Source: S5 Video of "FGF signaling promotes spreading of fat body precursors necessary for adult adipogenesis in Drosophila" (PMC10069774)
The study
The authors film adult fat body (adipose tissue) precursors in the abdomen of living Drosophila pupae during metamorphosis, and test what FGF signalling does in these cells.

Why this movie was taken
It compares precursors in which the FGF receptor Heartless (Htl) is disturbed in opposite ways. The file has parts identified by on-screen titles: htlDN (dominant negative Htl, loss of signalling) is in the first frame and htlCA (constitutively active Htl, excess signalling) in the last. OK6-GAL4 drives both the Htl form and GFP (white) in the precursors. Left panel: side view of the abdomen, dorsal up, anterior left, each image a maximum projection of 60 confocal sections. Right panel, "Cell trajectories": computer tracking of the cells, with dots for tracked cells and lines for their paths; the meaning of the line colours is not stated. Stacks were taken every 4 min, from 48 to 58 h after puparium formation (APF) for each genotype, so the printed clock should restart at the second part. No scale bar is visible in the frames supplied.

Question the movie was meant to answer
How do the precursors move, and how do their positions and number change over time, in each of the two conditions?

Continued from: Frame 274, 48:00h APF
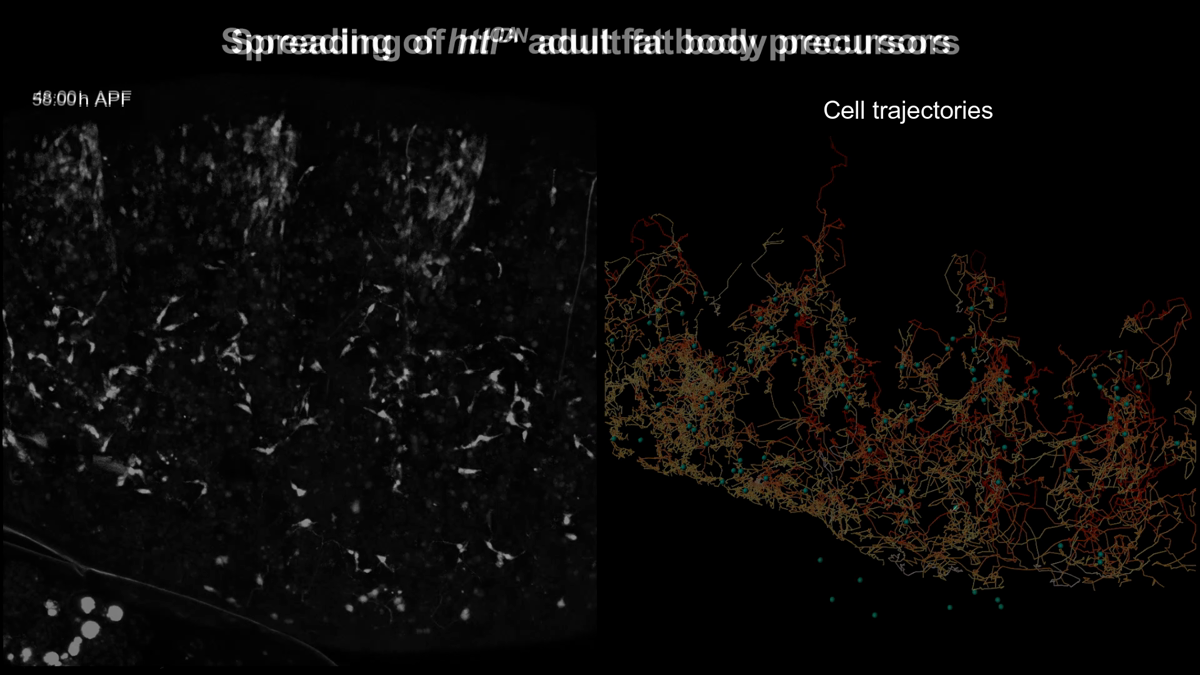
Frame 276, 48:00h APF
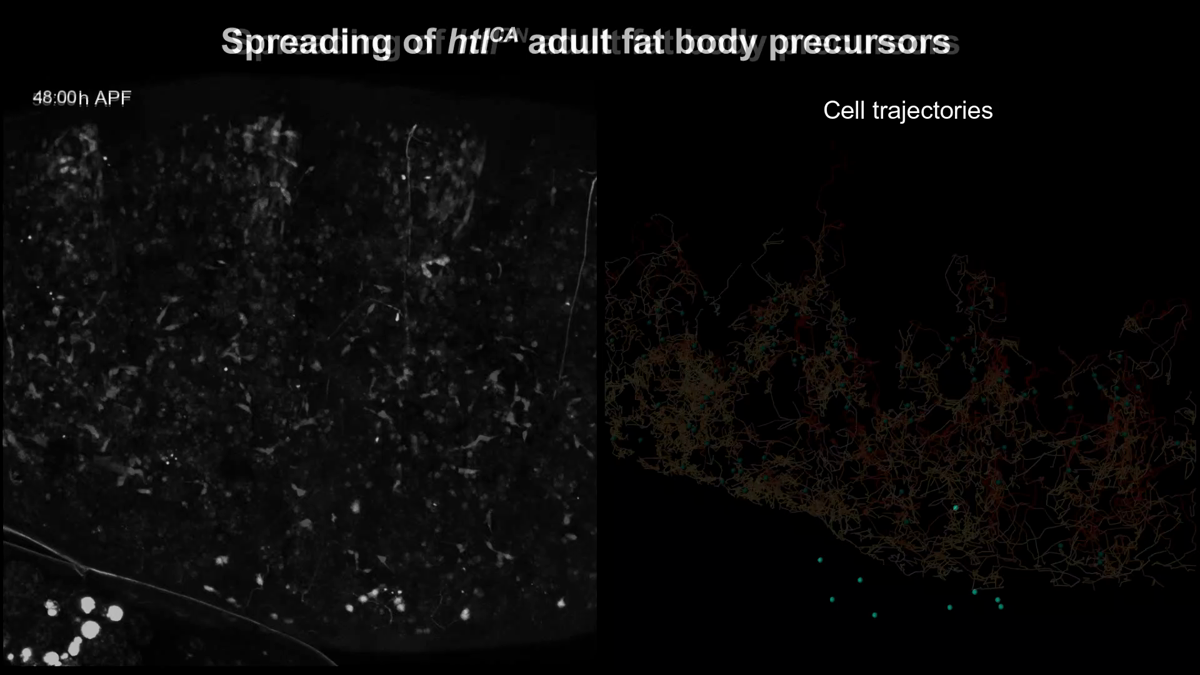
The htlCA animal is still at its 48 h starting point, so nothing has moved, but its population now stands apart from the fading htlDN image. Its precursors appear few and ventral: about nine tracked dots stay bright, each matching a compact GFP-positive cell, and only one lies clearly dorsal to the rest. A few similar ventral cells carry no dot, so this is not a full count.

The htlDN precursors already occupied the lateral abdomen at the same age. If this sparseness persists once the other image is gone, constitutive Heartless probably altered precursor number, survival or dispersal before 48 h. Differences in GFP brightness or body angle could contribute.

The small dorsolateral bright clump and the long dorsoventral lines have no tracks. The lines could be neuronal processes, given OK6-GAL4 activity in motor neurons, while the clump's identity is unclear. Neither is evidence of dorsal spreading.

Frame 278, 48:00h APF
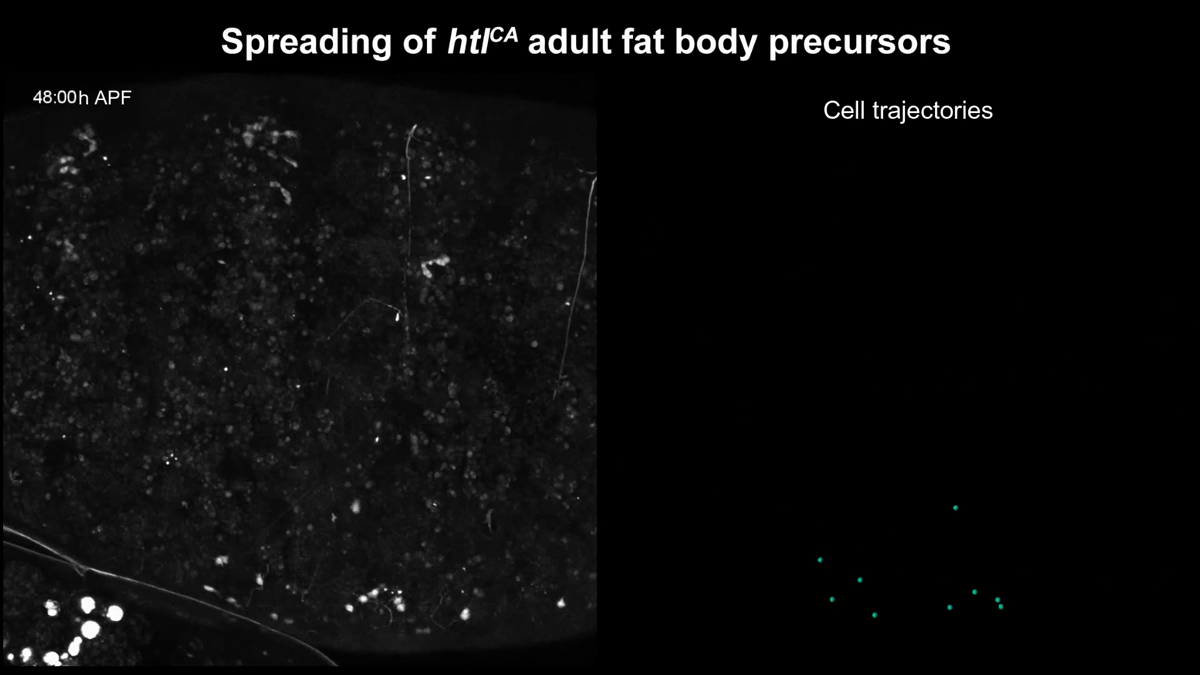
The htlCA pupa, now seen without the other animal's fading image, has very few recognisable fat body precursors at 48 h APF, and they are nearly all ventral. Only nine cells are tracked, with a few similar ventral ones unmarked, whereas the htlDN animal already had many precursors through its lateral abdomen at this age. The lateral region here holds mainly dim, small round cells, perhaps haemocytes or other background tissue, and no population of bright spindle-shaped precursors.

The shortage therefore arose before filming. In the same study's control recording, the side view already holds more ventral precursors at about 35 h, so these cells appear at least 12 h behind. Late release from the ventral midline, where control precursors collect before fanning out, is a strong candidate; poor proliferation, survival or a changed fate remain possible. Generally weak GFP is unlikely, since the ventral cells are bright. Most remaining precursors look compact, with few processes.

Untracked bright dorsal clusters persist at roughly segmental spacing, so they belong to this animal, and the control has similar ones. The large anteroventral bodies lie beyond a curved boundary, perhaps inside an overlying appendage, so they may not be abdominal at all.

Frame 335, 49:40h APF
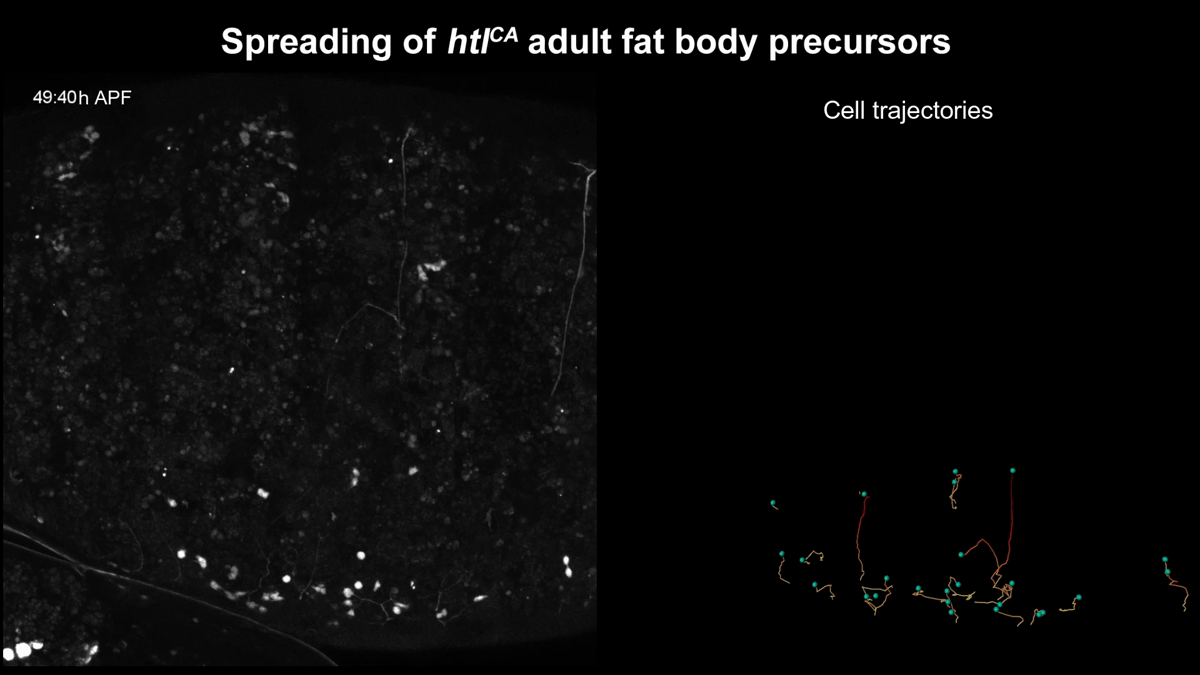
The htlCA precursors are motile, a few make strikingly direct dorsal runs, and even the leading cells divide. The most dorsal tracked precursor rounds up and splits in two by 48:20, and its daughters then edge dorsally. Two others leave the ventral group along nearly straight paths. The more anterior one covers most of its distance between about 48:16 and 49:12, then stops, rounds up from about 49:20 and splits by 49:36, so its halt is a pause for mitosis rather than lost drive. The more posterior one is still advancing at 49:40. Constant receptor activity therefore abolishes neither directed movement nor division, perhaps because other cues, tissue tracks or outward crowding still steer the cells. Most others take short, twisting paths and stay ventral.

Bright precursors along the ventral margin also become more numerous, and tracked dots rise from nine to more than twenty. Cells probably enter from beyond the imaged ventral edge as well as dividing, so the initial shortage may partly reflect delayed arrival.

The lateral and dorsal abdomen remains nearly devoid of tracked precursors. The untracked dorsal clusters barely move, supporting another identity.

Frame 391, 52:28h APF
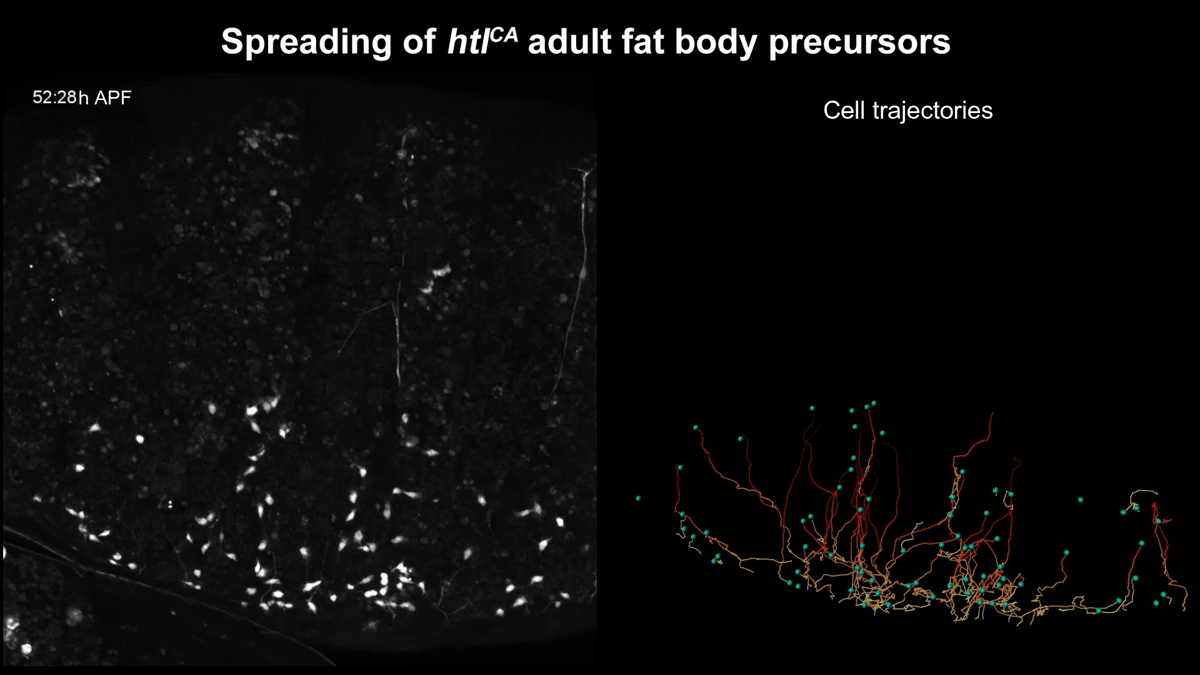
The htlCA precursors now spread as repeated dorsal streams instead of isolated runs. From about 50:08 they crowd ventrally, and by 51:04 a loose file of spindle-shaped cells climbs through the anterior mid-abdomen, with a second, shorter stream behind it. Many paths bend ventrally, then turn steeply dorsal, and nearly half of each cell's movement is on average net dorsal gain, so constant receptor activity still permits polarised, outward-biased movement. Tissue cues or pressure from crowded neighbours could supply the direction.

The most dorsal precursor slows after about 51:04. Followers catch up and gather around it by 52:04, and the front advances little more by 52:28. The earlier posterior runner loses its marker by about 50:52, so its fate is unknown.

The ventral population stays dense despite these departures, and recognisable labelled cells more than double, from roughly 35 to 80, suggesting continued entry from beyond the ventral edge, probably with division. This favours late arrival over a lasting shortage of precursors. The streams also recall the htlDN files, suggesting a shared substrate, but travel here is far more outward.

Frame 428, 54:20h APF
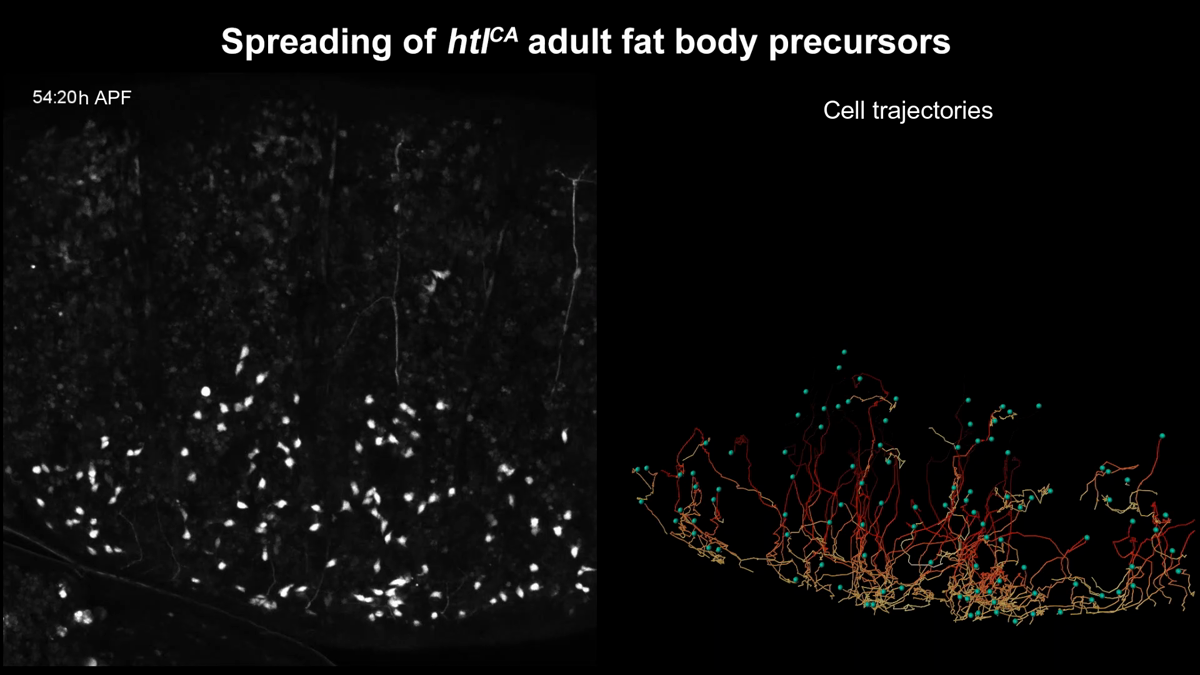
The htlCA precursors are turning their streams into a broader field of cells. The anterior front resumes after its pause: a few leaders advance by about 53:08, then largely hold there while followers gather behind them. The next stream posteriorly catches up more gradually, packing cells just behind its front by 54:20. Ventral precursors keep moving dorsally, including a conspicuous dense group around 53:44, so intermediate ground fills while the ventral pool persists. Continued entry and division could both supply these cells.

Many are now separate and more compact than the earlier spindle-shaped stream cells. Their wider distribution fits dispersal away from crowded neighbours, perhaps through contact repulsion. A curved posterior chain at 52:48 has broken up by 53:24, so contacts remain brief here too.

A dark mid-abdominal patch stays nearly empty as precursors pass around it, again suggesting local obstruction. Faint dorsal streaks strengthen without tracks, much as in htlDN at a similar age, so they probably belong to the maturing body wall.

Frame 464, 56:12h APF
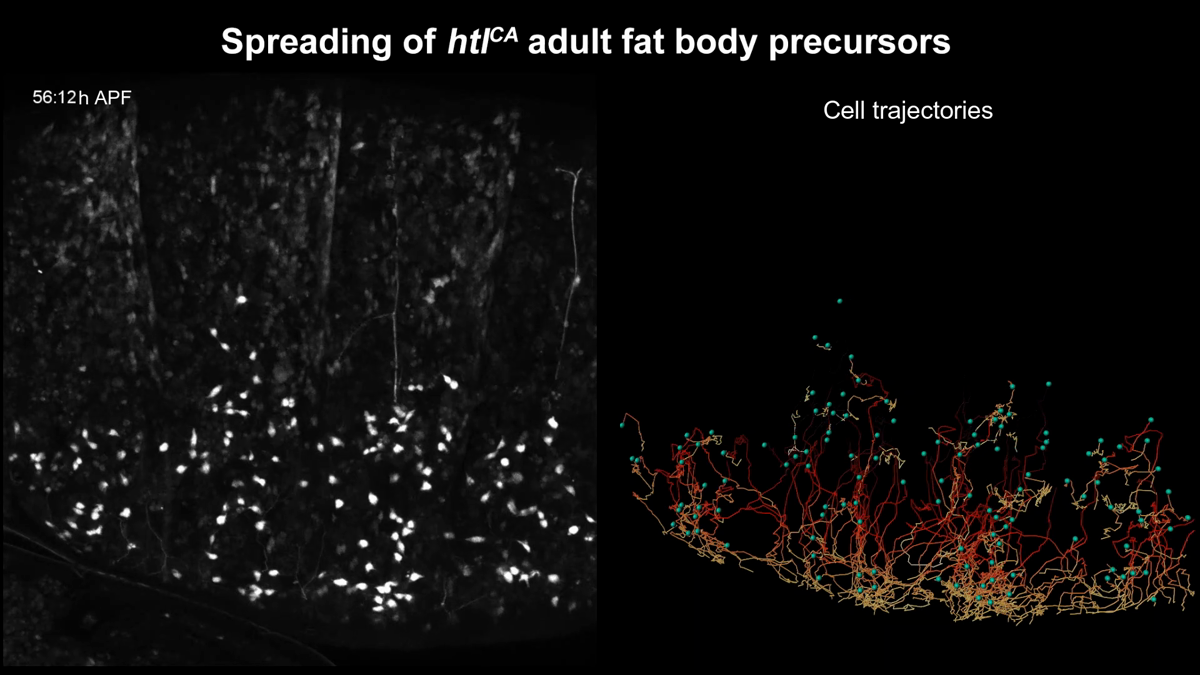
The htlCA precursors keep extending their territory, but through a few leaders and slow filling behind them rather than a uniform front. In the anterior stream, two leaders reach similar levels by 54:56. One pulls ahead by about 55:36, then nearly holds. The other is round at 55:16, is replaced by two adjoining tracked dots by 55:36, and by 56:12 there are two spindle-shaped cells. This is probably a division at the front, so spreading cells can both migrate and proliferate.

The next stream advances only modestly, and its cells gather around the ventral end of the long neuron-like process. That process may share their tissue path or offer a contact site, though overlap in projection could mislead. Behind, the lateral groups spread into a broader, still uneven field, while a ventral pool remains.

Dorsally, untracked signal strengthens in place into segmental bands, as in htlDN, supporting body-wall maturation independent of arriving precursors. Most of the dorsal abdomen still lacks fat precursors.

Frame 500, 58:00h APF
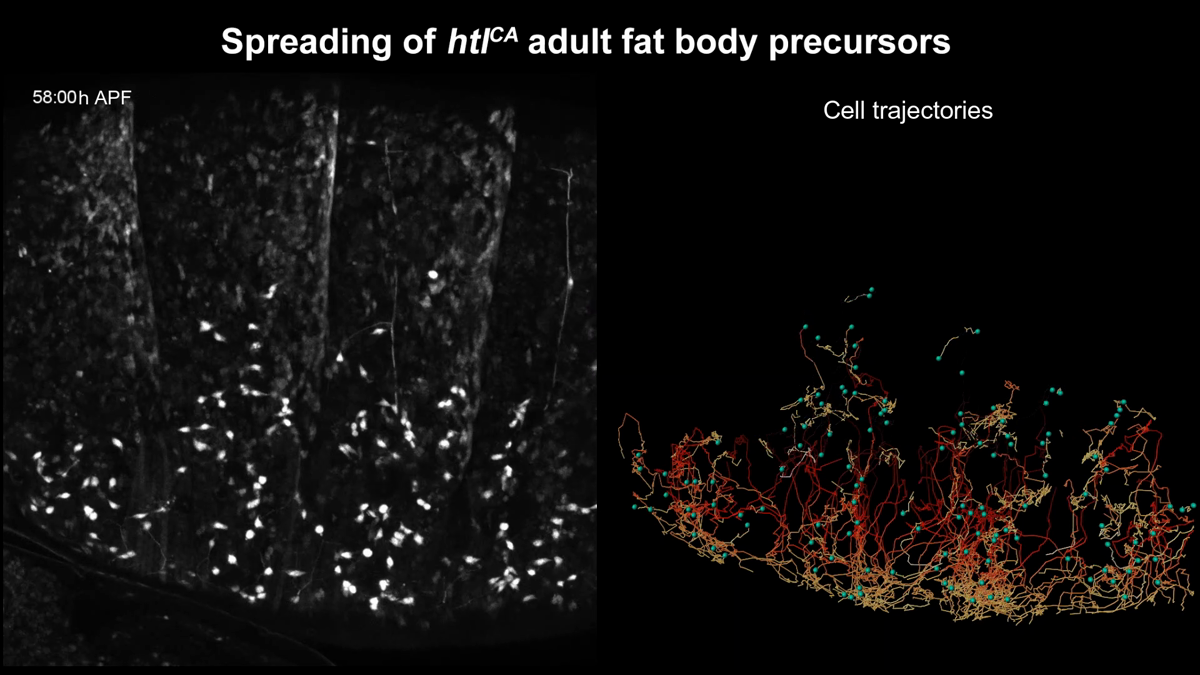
The htlCA precursors end their recording with only a few leaders still gaining ground; the population as a whole has stopped advancing, and after 57 h its net dorsal movement is nil although the cells keep crawling. One leader leaves the second stream and runs dorsally, fastest from about 56:28 to 57:24, then slows and rounds beside the untracked dorsal cluster by 58:00. It has no dot, so the tracks understate dorsal reach. Two others climb together to a side branch of the neuron-like process. The front one is round by about 57:12 as its follower touches it, and by about 57:36 three cells lie in a chain along the branch before separating. The leader therefore probably divided, and the branch may serve as a path. The anterior leader mostly shifts posteriorly.

Behind them, the lateral field and ventral pool stay populated, with cell number nearly level. By the same age, htlDN precursors had thinned from the ventral side, whereas these have gained cells and ground from a much sparser, more ventral start. Active Heartless may therefore favour outward movement and cell number, although late arrival of an otherwise normal population could look the same. Most of the dorsal abdomen remains empty.

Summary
Adult fat body precursors are motile mesenchymal cells that must spread beneath the abdominal wall and multiply before forming fat tissue. With dominant-negative Heartless, they already fill the ventrolateral abdomen at 48 h APF. They keep crawling along looping paths, gathering into strands and knots and dispersing within tens of minutes. Their dorsal limit gains little; one scout runs far dorsally by 53 h. The ventral abdomen begins thinning around 53 h, partly because precursors detach and vanish, and loses about two thirds of its recognisable cells by 58 h. The rest form a sparse, stretched lateral network.

With constitutively active Heartless, only a few ventral precursors are recognisable at 48 h. Two run dorsally by 49:40, leaders divide, and more cells appear ventrally, probably by entry as well as division. From about 50:08, streams climb dorsally behind a few leaders. Net dorsal movement fades after about 56 h, leaving compact, separate cells in a broad ventrolateral field. Segmental body-wall signal strengthens independently in both animals from about 54 h. Most dorsal territory still lacks precursors in both.

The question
The movie answers this partly. The htlDN precursors move actively but mostly reshuffle locally, then become fewer, from the ventral side (48:00, 53:00, 58:00 htlDN). At most about a fifth of their average movement is net dorsal gain. In htlCA this is nearly half until 53 h and then falls to nothing by 58 h, while recognisable cells rise from about 25 to 140 (49:40, 58:00 htlCA).

However, htlCA shows greater gain, not greater final reach. The same study's control recordings put both in context: control precursors gather along the ventral midline, fan out from about 34 h, fill the side of the abdomen more densely than either mutant by 45 h, and lie well onto the back by 49 to 56 h. Both disturbances therefore appear to leave the fat body short of normal coverage, htlDN through weak outward bias and cell loss, htlCA at least partly through a late start. With one animal per condition and incomplete tracking, the movie cannot separate arrival, division, death and exit from view.

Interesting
1. The htlCA precursors at 48 h are at least as ventral and scarce as control cells at about 35 h, then travel dorsally much as controls do. Excess signalling may hold them at the midline or delay their dispersal, opposite to a simple "more FGF, more spreading" rule. Slow development of the whole animal is unlikely, since the dorsal body-wall signal rises at nearly the same age in both mutants. Test: film htlCA siblings from 30 h, and switch htlCA on only later.

2. Late htlDN precursors are stretched and linked, and some detach, whereas htlCA cells are compact and spaced apart; about half of htlDN cells but a fifth of htlCA cells are more than twice as long as wide. Heartless may support attachment, or alter protrusion or contact repulsion, though crowding also differs. Test: measure adhesion, shape and collisions at matched density, in mosaics with wild-type cells.

3. Both genotypes use roughly regularly spaced routes and skirt nearly empty patches; some htlCA cells gather along a probable neuronal process. Control precursors also advance in segmental bands, so body-wall tissue may guide or obstruct them. Neuronal contact is uncertain in projection. Test: label muscle, nerve and epidermis in three dimensions, then ablate candidates.

